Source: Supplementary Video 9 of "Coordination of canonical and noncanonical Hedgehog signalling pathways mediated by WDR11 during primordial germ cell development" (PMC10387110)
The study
The authors use mice and mouse cell lines with altered Wdr11, a gene linked to Kallmann syndrome, to test its part in Hedgehog signalling and in the development of primordial germ cells (PGCs, the precursors of eggs and sperm).

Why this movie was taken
It belongs to a set of four comparing PGCs on wild-type or Wdr11-knockout feeder cells, with solvent (DMF) or the recombinant Hedgehog ligand Shh-N. This one is wild-type feeder plus Shh-N. Genital ridge cells from E10.5 StellaGFP mouse embryos, wild type for Wdr11, were plated on a layer of NIH3T3/Cas9 mouse fibroblasts pre-treated with mitomycin C so that they do not divide. Green is GFP driven by the Stella promoter, which marks PGCs; the grey image shows the unlabelled cells. Single panel, confocal microscope, 37 °C. Methods give one image every 15 min, for 10 h; a figure legend says tracking lasted 16 h, so the exact length is unsure. No clock or scale bar is seen in the first and last frames.

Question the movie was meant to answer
How does a GFP-labelled PGC behave and move on wild-type feeder cells in the presence of Shh-N?

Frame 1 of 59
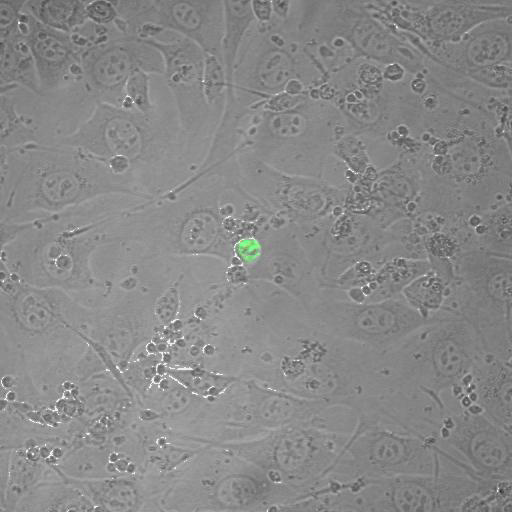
A single primordial germ cell (PGC) sits on a lawn of mitomycin-arrested fibroblasts, marked by GFP from the Stella promoter, which is active in germ cells but not in the neighbouring somatic cells. In the mouse embryo, PGCs at E10.5 are finishing their migration from the hindgut into the genital ridges, crawling by extending protrusions, gripping neighbours and matrix, and following cues such as Kit ligand and CXCL12 from somatic cells. Here the feeder replaces that tissue as substrate and probably as a source of survival factors.

The added Shh-N should bind Patched and release Smoothened, activating Gli factors, a response that in fibroblasts depends on the primary cilium. With Wdr11 intact in both PGC and feeder, this movie tests how the PGC moves when ligand is present. Ligand bathes both cell types, so any effect could be direct or relayed by the feeder.

The PGC starts compact and nearly round, with no clear protrusion, so it is probably only loosely spread. It touches small granular bodies, perhaps dying or blood cells from the dissociated ridge. The fibroblasts are broad and flat, with large nuclei and prominent nucleoli, as expected of attached, arrested cells. Motility cannot be judged yet.

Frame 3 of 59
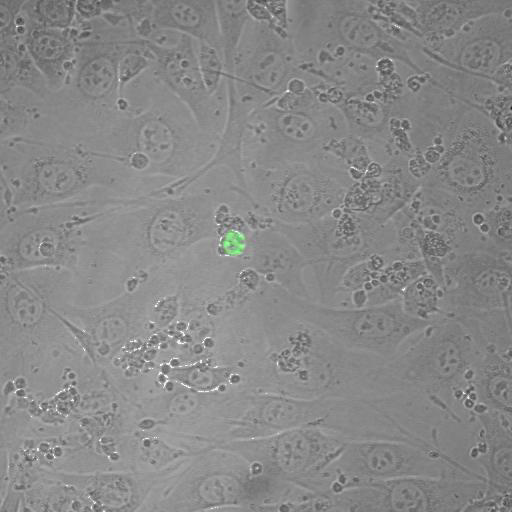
The PGC has shifted by a bit more than half its own diameter, nearly all of it in the first interval, and then almost stalled. It stays rounded throughout, with at most a slight point on its trailing side and no clear leading protrusion. It pulls apart from the granular cell it was touching, while the cluster on its other side and one small body stay with it, so its adhesions are probably uneven.

Mitomycin stops feeder division, not feeder motility. The fibroblast beside the PGC carries its nucleus farther than the PGC travels, in broadly the same direction, and a spindle-shaped fibroblast withdraws its long process. Other nuclei stay put or move differently, which argues against simple stage drift. The PGC may therefore be crawling weakly, or riding on a moving feeder and tugged by attached cells. One short step cannot separate these, nor show an effect of Shh-N.

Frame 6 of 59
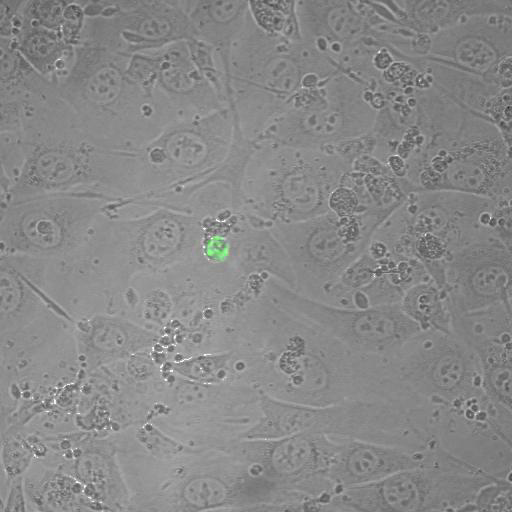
The PGC keeps moving, covering about 0.7 of its own diameter over three uneven steps, so the near-stall seen earlier was only a pause. It remains rounded, with no clear leading protrusion, and the attached small cells travel with it and shuffle around its edge, probably held by adhesion.

The PGC gains on the fibroblast nucleus ahead, closing roughly a third of the gap between their edges, so that cell alone does not explain its travel. However, a faint feeder nucleus behind appears to advance at a similar pace, so the PGC could still be riding on that cell's moving surface. Feeder nuclei farther off shift the opposite way, again ruling against stage drift. Small blebs or contractile pushes could also move a rounded cell, but none is resolved here.

Stella-GFP remains bright, consistent with an intact germ cell. A Shh-N effect still cannot be inferred without the solvent control.

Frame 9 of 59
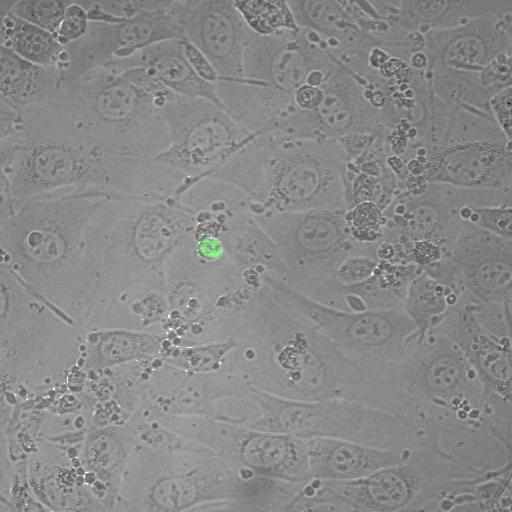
The PGC slows again. It barely moves over the first interval, then drifts in its earlier direction by about a quarter of its diameter in all, well below its previous pace. It becomes slightly wider than tall but extends no resolved protrusion, so this may be a small contractile change or a slight tilt rather than polarisation.

The fibroblast nucleus ahead advances by a similar amount, so the PGC no longer gains on it, and a nearby chain of small granular bodies also shifts a little the same way. Such shared motion favours passive carriage on the feeder, although weak crawling remains possible. The feeder below is active: a thin, curved fibroblast margin appears near the PGC partway through, while a nucleus above travels the opposite way.

The companion cluster loosens. Its outer bodies separate from the PGC, while the granular one stays attached, suggesting differing adhesion strengths. Stella-GFP stays bright, so the slowing is not accompanied by obvious loss of cell integrity.

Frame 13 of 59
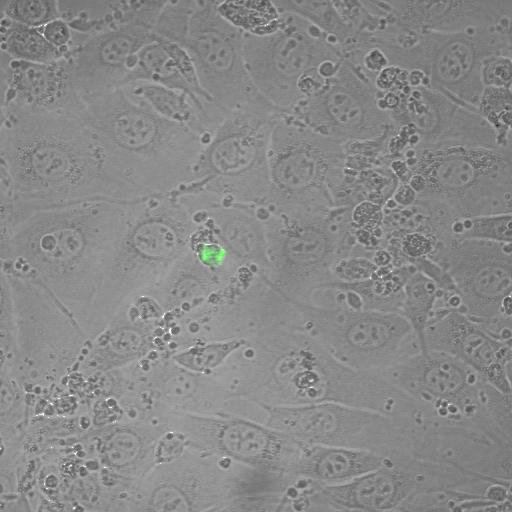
The PGC is now reshaping more than it travels. It moves about a third of its diameter over four intervals, and the fibroblast nucleus ahead shifts nearly as far the same way, so net movement relative to that neighbour is small and the gap no longer closes. The PGC's outline changes from frame to frame, becoming angular, rounder, then flat against its granular companion and narrower on the opposite side. This suggests a contractile cortex pressing against an adhesive contact, but no sustained leading protrusion forms, so stable polarity is not evident.

The feeder is more mobile. The fibroblast above loses its long, straight process early on, and its nucleus then travels about one PGC diameter. A faint nucleus on the PGC's other side shifts differently from the PGC, which weakens the idea that this cell simply carries it, though surface flow or a different underlying fibroblast could still do so. The granular companion stays attached, perhaps anchoring the PGC. Stella-GFP persists.

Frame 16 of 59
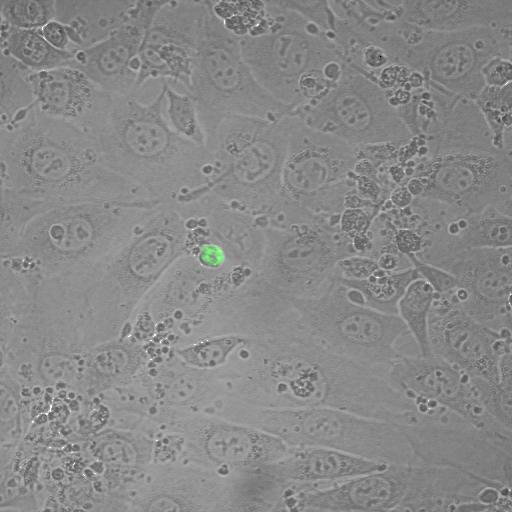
The PGC has all but stopped. Over three intervals it shows no net movement beyond frame-to-frame jitter, while the large fibroblast nucleus beside it slides steadily by roughly two-thirds of a PGC diameter. The PGC is therefore not simply carried with that fibroblast's nucleus. Its arrest probably reflects a grip on a different, quieter part of the feeder, or a lack of its own traction.

The PGC also rounds up. Its flattened face disappears as the granular companion shifts toward one side and their broad contact shrinks. This supports the idea that adhesion and pressing against that neighbour helped shape the PGC; with less contact, cortical tension would pull it back toward a sphere. It shows no leading protrusion.

The fibroblasts keep remodelling. The neighbouring nucleus lengthens parallel to a sharpening cell margin that reaches toward the PGC, probably reflecting aligned cytoskeletal tension. Farther off, one thin process withdraws within two intervals. Stella-GFP persists, so the pause is not accompanied by obvious PGC death.

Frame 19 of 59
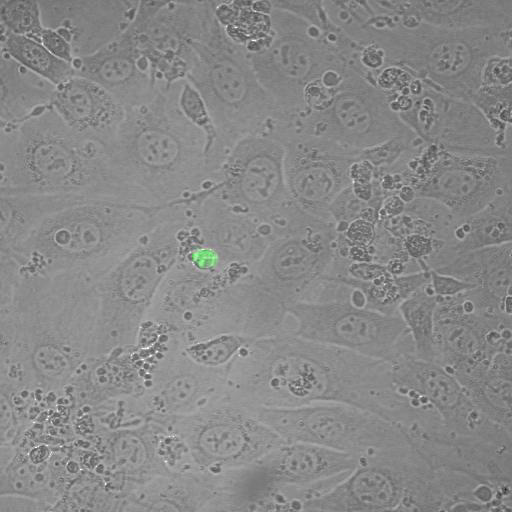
The PGC resumes a slow drift after its stall, covering about a third of its diameter, mostly over the last two intervals. It moves toward the side bearing its granular companion, which stays attached while the small outer bodies close in, so the group shifts and tightens together. The PGC ends wider than tall and slightly pointed at this contact. Adhesive pull from the companion and cortical contraction could both produce that shape, and there is still no resolved leading protrusion to indicate sustained crawling.

The neighbouring fibroblast's nucleus travels about one PGC diameter and pulls farther away, again showing that the PGC is not locked to that nucleus. The feeder's curved margin persists, and the loose granular cells at its far end gather into a narrow column along it, probably swept or dragged by the moving fibroblast surface. Similar local forces could be moving the PGC's group. Another fibroblast, farther off, narrows into a spindle with a thin tail. Stella-GFP remains bright.

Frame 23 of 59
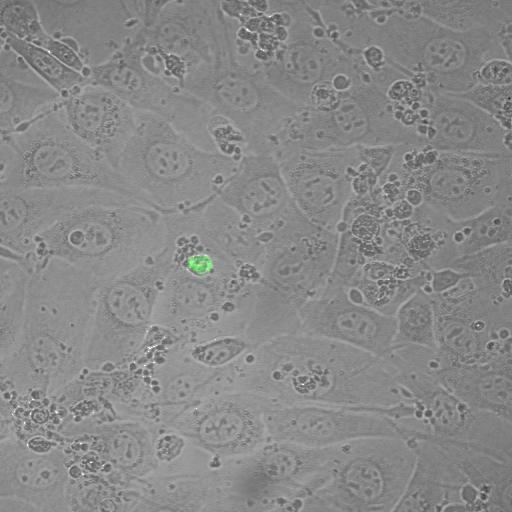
The PGC keeps creeping slowly with its attached cells, covering only about a third of its diameter. It first edges toward its granular companion, then turns mainly toward the nearby feeder nucleus, fastest in the last interval. The companion cluster shifts with it, so adhesion still links the group. The PGC now stays oval in every frame, about 1.3 to 1.4 times longer than wide, with its long axis toward the companion. Because it turns while that axis holds, the shape more likely reflects pulling or pressing at this contact than a front aimed along its path, and no leading edge is resolved.

That feeder nucleus becomes clearer beside the PGC but moves sideways as the PGC initially edges the other way, and a granular chain near it gathers into clumps and pulls away. The larger fibroblast nucleus travels about one PGC diameter. The PGC therefore does not simply follow either nucleus, although local membrane flow or weak crawling could still move it.

Farther off, the spindle-shaped cell loses its tail, contracts, stretches again and then contracts into a granular, lobed body. This repeated shape change suggests strong, reversible contraction, although early death is possible. The PGC shows no such collapse and keeps strong Stella-GFP.

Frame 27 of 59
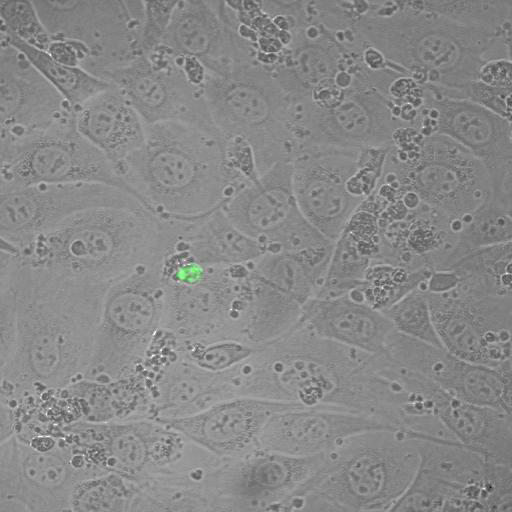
The PGC moves again after two nearly still intervals, covering a little over half its diameter, mostly in the last two. It heads diagonally toward the large fibroblast nucleus, which barely shifts. It stays oval through both the pause and the move and sharpens only slightly toward its granular companion as it speeds up. In other work, mouse PGCs elongate when exposed to Kit ligand, and migrating PGCs in the embryo are elongated while those already in the gonad are rounder (PMC3245308). This PGC's shape approaches that migratory range, so weak polarisation is possible. Adhesive pull explains it equally well, since the companion packs closely against the PGC and travels with it, and the oval persists when the PGC is still. No distinct protrusion is resolved.

A neighbouring fibroblast's curved margin smooths into a broad arc as its nucleus moves toward it, consistent with an advancing, tensioned edge. Small bodies along the margin shift too, probably carried by its surface.

The granular, lobed cell spreads, then narrows and extends a thin tail, so its collapse was a reversible contraction rather than death. Stella-GFP stays bright in the PGC.

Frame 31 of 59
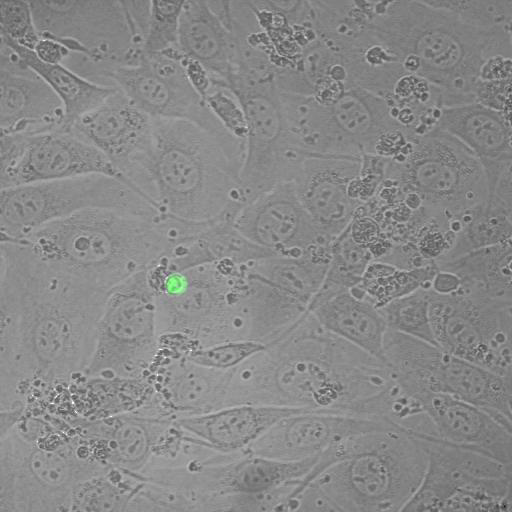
The PGC makes one of its larger moves so far, covering roughly three-quarters of its diameter toward the large fibroblast nucleus and travelling fastest in the last interval. It gains on that nucleus, which shifts about half as far in broadly the same direction, and slides along the faint feeder nucleus below it, which also drifts the same way but less than half as far. Riding with either cell body therefore explains only part of the move; local flow of the feeder surface or weak crawling could supply the rest.

The oval shape it has kept for several hours now relaxes, and it is round when it moves fastest. Elongation, which I raised as possible weak polarisation, is not needed for movement. The granular companion stays on the leading side and ends wrapped closely against the PGC, while a small outer body is left behind. The companion may be towing the PGC, or both may be crawling or being carried.

The granular cell that contracted earlier lengthens and migrates about two PGC diameters until it lies end to end with another granular cell, further evidence that it is alive.

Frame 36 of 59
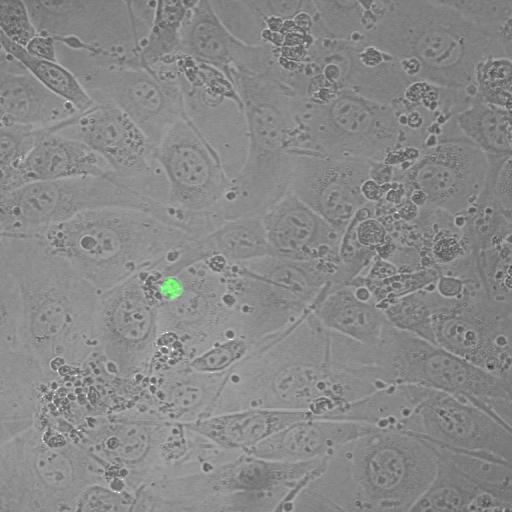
The PGC slows after its faster run and almost stalls again. It drifts about a third of its diameter toward the large fibroblast nucleus, nearly all in the first two intervals, then only jitters. That nucleus stays nearly in place, so the earlier drift again did not depend on riding with it. The PGC remains essentially round, with no resolved protrusion, and keeps bright Stella-GFP; it fits intermittent weak traction, or local pulling that has eased, better than sustained polarised crawling.

Its granular companion loosens from a compact wrap into a patchy string of small bodies, still touching the PGC. It may be fragmenting or detaching, and a weaker grip could explain why the PGC loses momentum, though the timing only suggests this.

Below them, the granular chain contracts into a rounded clump and parts from its lower bodies, probably through adhesion and feeder-surface movement. Farther away, the motile granular cell first advances, then appears to pull back sharply, leaving a thin process, consistent with strong contractility.

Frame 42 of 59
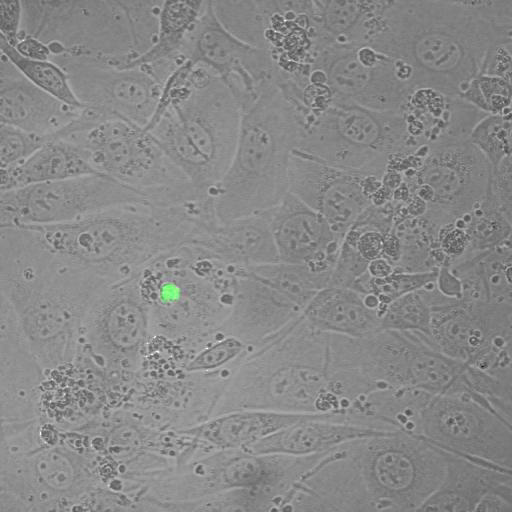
The PGC stays largely parked. It makes one small step early, about a fifth of its diameter toward the feeder side below, then only jitters for the remaining intervals. The large fibroblast nucleus beside it shifts slightly in the same general direction, so slight carriage on the feeder could account for this step as well as weak crawling. The PGC's outline changes from round to more angular and compact, again without a resolved protrusion. Cortical contraction could do this, although a focus change could also make the cell look smaller and its Stella-GFP more even.

The granular companion gathers back into a rounder cluster on the PGC, which weakens my suggestion that it was detaching and that a loosening grip slowed the PGC.

Below, the clump I described as parting from its lower bodies takes them back in and broadens, while a larger cluster nearby compacts, probably through adhesion and feeder-surface movement. The distant motile granular cell contracts and presses against its granular neighbour until their outlines merge. One cell of the pair, probably the motile one, then stretches into a thin spindle and so remains alive, while a granular lump and a pale round body, perhaps a bleb, stay beside it.

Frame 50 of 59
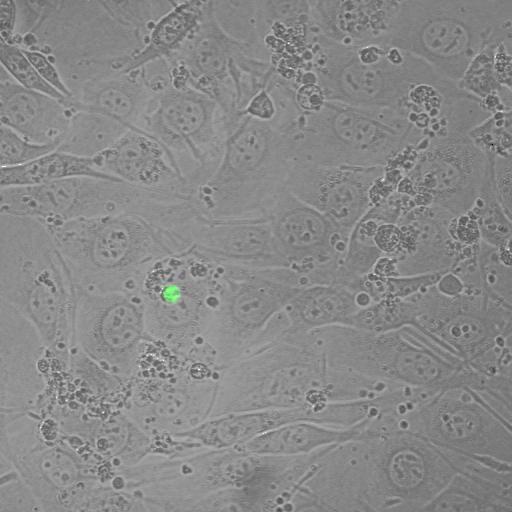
The PGC remains parked overall, but makes a small out-and-back excursion: it creeps about a quarter of its diameter in the first four intervals, then returns in one. As it creeps, its GFP-bright area drops by about 30% within three intervals, total Stella-GFP signal falls by about a third, and both stay low. Its outline shrinks too and a dark rim appears on the companion's side. Neighbouring cells keep their sharpness, so a shift of the whole focus is unlikely; the PGC may have rounded up, risen or lost volume. Stella-GFP stays bright and the cell does not fragment.

A faint feeder nucleus just below the PGC stays nearly still, while the companion's small bodies form an arc over the PGC's other side. In other fibroblasts, objects bound near the cell edge travel on the surface toward the nucleus (PMC5299216), so the PGC may be resting where such flow ends; adhesion to a quiet feeder would look similar.

Below, a spindle-shaped cell shortens, then within three intervals rounds, roughens and shrinks into a small dense body, which suggests apoptosis. On a nearby fibroblast, the round body that has sat against the nucleus since the start abruptly breaks into pieces that disperse around the nucleus, probably an engulfed corpse being degraded, though uptake is not shown. The large granular cluster spreads along a feeder cell. Farther away, the motile cell rounds up, then moves off as a compact, pointed cell.

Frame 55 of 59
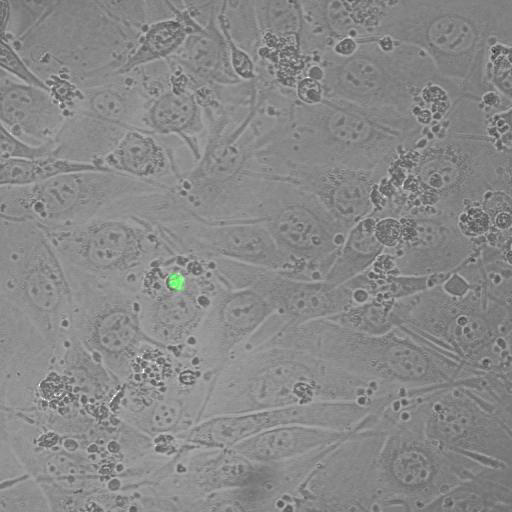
The PGC has set off again, covering about two-thirds of its diameter after almost no movement in the first interval, then moving faster toward the end. It leaves the faint feeder nucleus below, which stays nearly in place, and moves into the hollow of the companion arc, whose bodies shift much less. Simple carriage with the arc therefore fits poorly. Moving away from that nucleus also weakens my idea that surface flow was holding the PGC there. Weak crawling or pull from the companions remains possible, but the PGC stays rounded, with no resolved protrusion. Its bright Stella-GFP and renewed travel argue that the earlier apparent shrinkage was not death.

Other cells show stronger contractility. The distant motile cell elongates, rounds for about two intervals, then stretches again without dividing. A spindle-shaped cell at the far edge of the feeder abruptly becomes a granular clump in the last interval, either by reversible contraction or the start of apoptosis. The large granular cluster below gathers at one end.

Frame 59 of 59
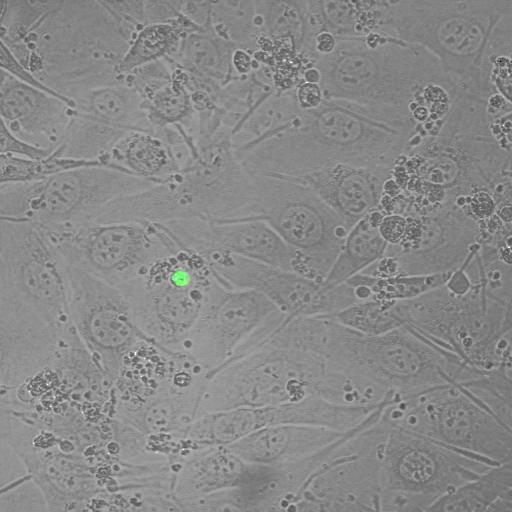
The PGC ends the movie as it has behaved throughout, in a short step after a pause. It stalls for two intervals, edging back very slightly, then moves toward the hollow of the companion arc, a net shift of about a third of its diameter. The arc tightens and shifts broadly the same way, and a dark body behind the PGC closes in, so this time local feeder-surface flow or mutual adhesion explains the step as well as crawling. A faint GFP speck appears in the companion cluster for two frames, possibly shed PGC material, although an image artefact is as likely.

The PGC finishes round, with bright Stella-GFP. Overall it stays viable and moves intermittently without resolved polarity; whether Shh-N shaped this needs the solvent movie.

Elsewhere, the clump at the feeder's edge breaks into smaller pieces without re-spreading, favouring apoptosis. The distant motile cell rounds and turns granular beside a cluster; given its earlier recoveries, its fate remains open.

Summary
One Stella-GFP-positive PGC stays intact and undivided on a feeder whose fibroblasts are arrested but still crawl and reshape. Its movement probably combines weak traction, pull from adherent granular companions and forces from the feeder surface. At 15 min per image, 59 frames span about 14.5 h, but the interval is uncertain.

The PGC drifts in steps and pauses, covering about 1.5 of its starting diameters by 3 h (frame 13), then stalls until about 3.75 h (frame 16). It creeps on as an oval at 4.5–6.5 h (frames 19–27), and makes one of its larger moves at 6.5–7.5 h (frames 27–31), becoming round. It slows by 8.75 h and is nearly parked at 10.25–12.25 h (frames 42–50), reaching its farthest point, about four diameters out, at frame 46. It then partly reverses into the hollow of the companion arc by 14.5 h (frame 59), ending about three diameters from its start. No protrusion is resolved. Neighbouring nuclei move differently, so neither stage drift nor riding with one nucleus explains the whole path.

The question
On wild-type feeder with Shh-N, this PGC is intact, mostly rounded and intermittently motile. It moves steadily away from its start until frame 46, with a bend in its path around frames 11–13, then comes back by about one diameter. Frames 1–13 and 27–31 show clear displacement, 13–16 and 42–50 show pauses, and 50–59 show the return.

The movie answers the descriptive question partly. The path is clear, but active crawling cannot be separated from carriage or pulling, and fine protrusions may be unresolved. In the solvent movie on the same feeder type, the tracked PGC wanders over a longer total path yet ends within about one diameter of its start, so this cell's path is more directional. That is one cell against one cell and cannot show that Shh-N is the cause; many tracked cells and the Wdr11-knockout feeders are needed. Without a scale bar or certain interval, absolute speed is unknown.

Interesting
1. The PGC is oval in frames 19–27, about 1.4 times longer than wide, then round from frame 30. Migrating mouse PGCs are elongated and gonadal ones rounder (PMC3245308), yet here the fastest step of frames 27–31 is made by a round cell. The oval may be companion pull rather than polarity. The shape change is clear, its cause uncertain. Test by removing the companion bodies with a micropipette while tracking the PGC with a Golgi or actin marker.

2. A round body stays against one fibroblast's nucleus from frame 1 to 44, moves with it, then breaks up within one interval (frame 45) and its pieces disperse by frame 50. Loose groups of round bodies also gather into larger clusters on the feeder (frames 1 to 42). Fibroblasts may engulf and degrade dying cells. I am confident of the break-up but not of uptake. Test with membrane-labelled fibroblasts, a pH-sensitive dye on the dissociated cells and blocked phosphatidylserine recognition.

3. The PGC's GFP-bright area narrows by roughly a quarter in diameter overall, mostly in one drop at frames 42–45, when total GFP signal also falls by about a third. The rest of the field stays equally sharp, and the PGC of the solvent movie keeps nearly its size. The cell may round up, rise or lose volume; it later moves again, which argues against death. Confidence in the drop is high, in its cause low. Test with z-stacks, a membrane dye and a caspase reporter.

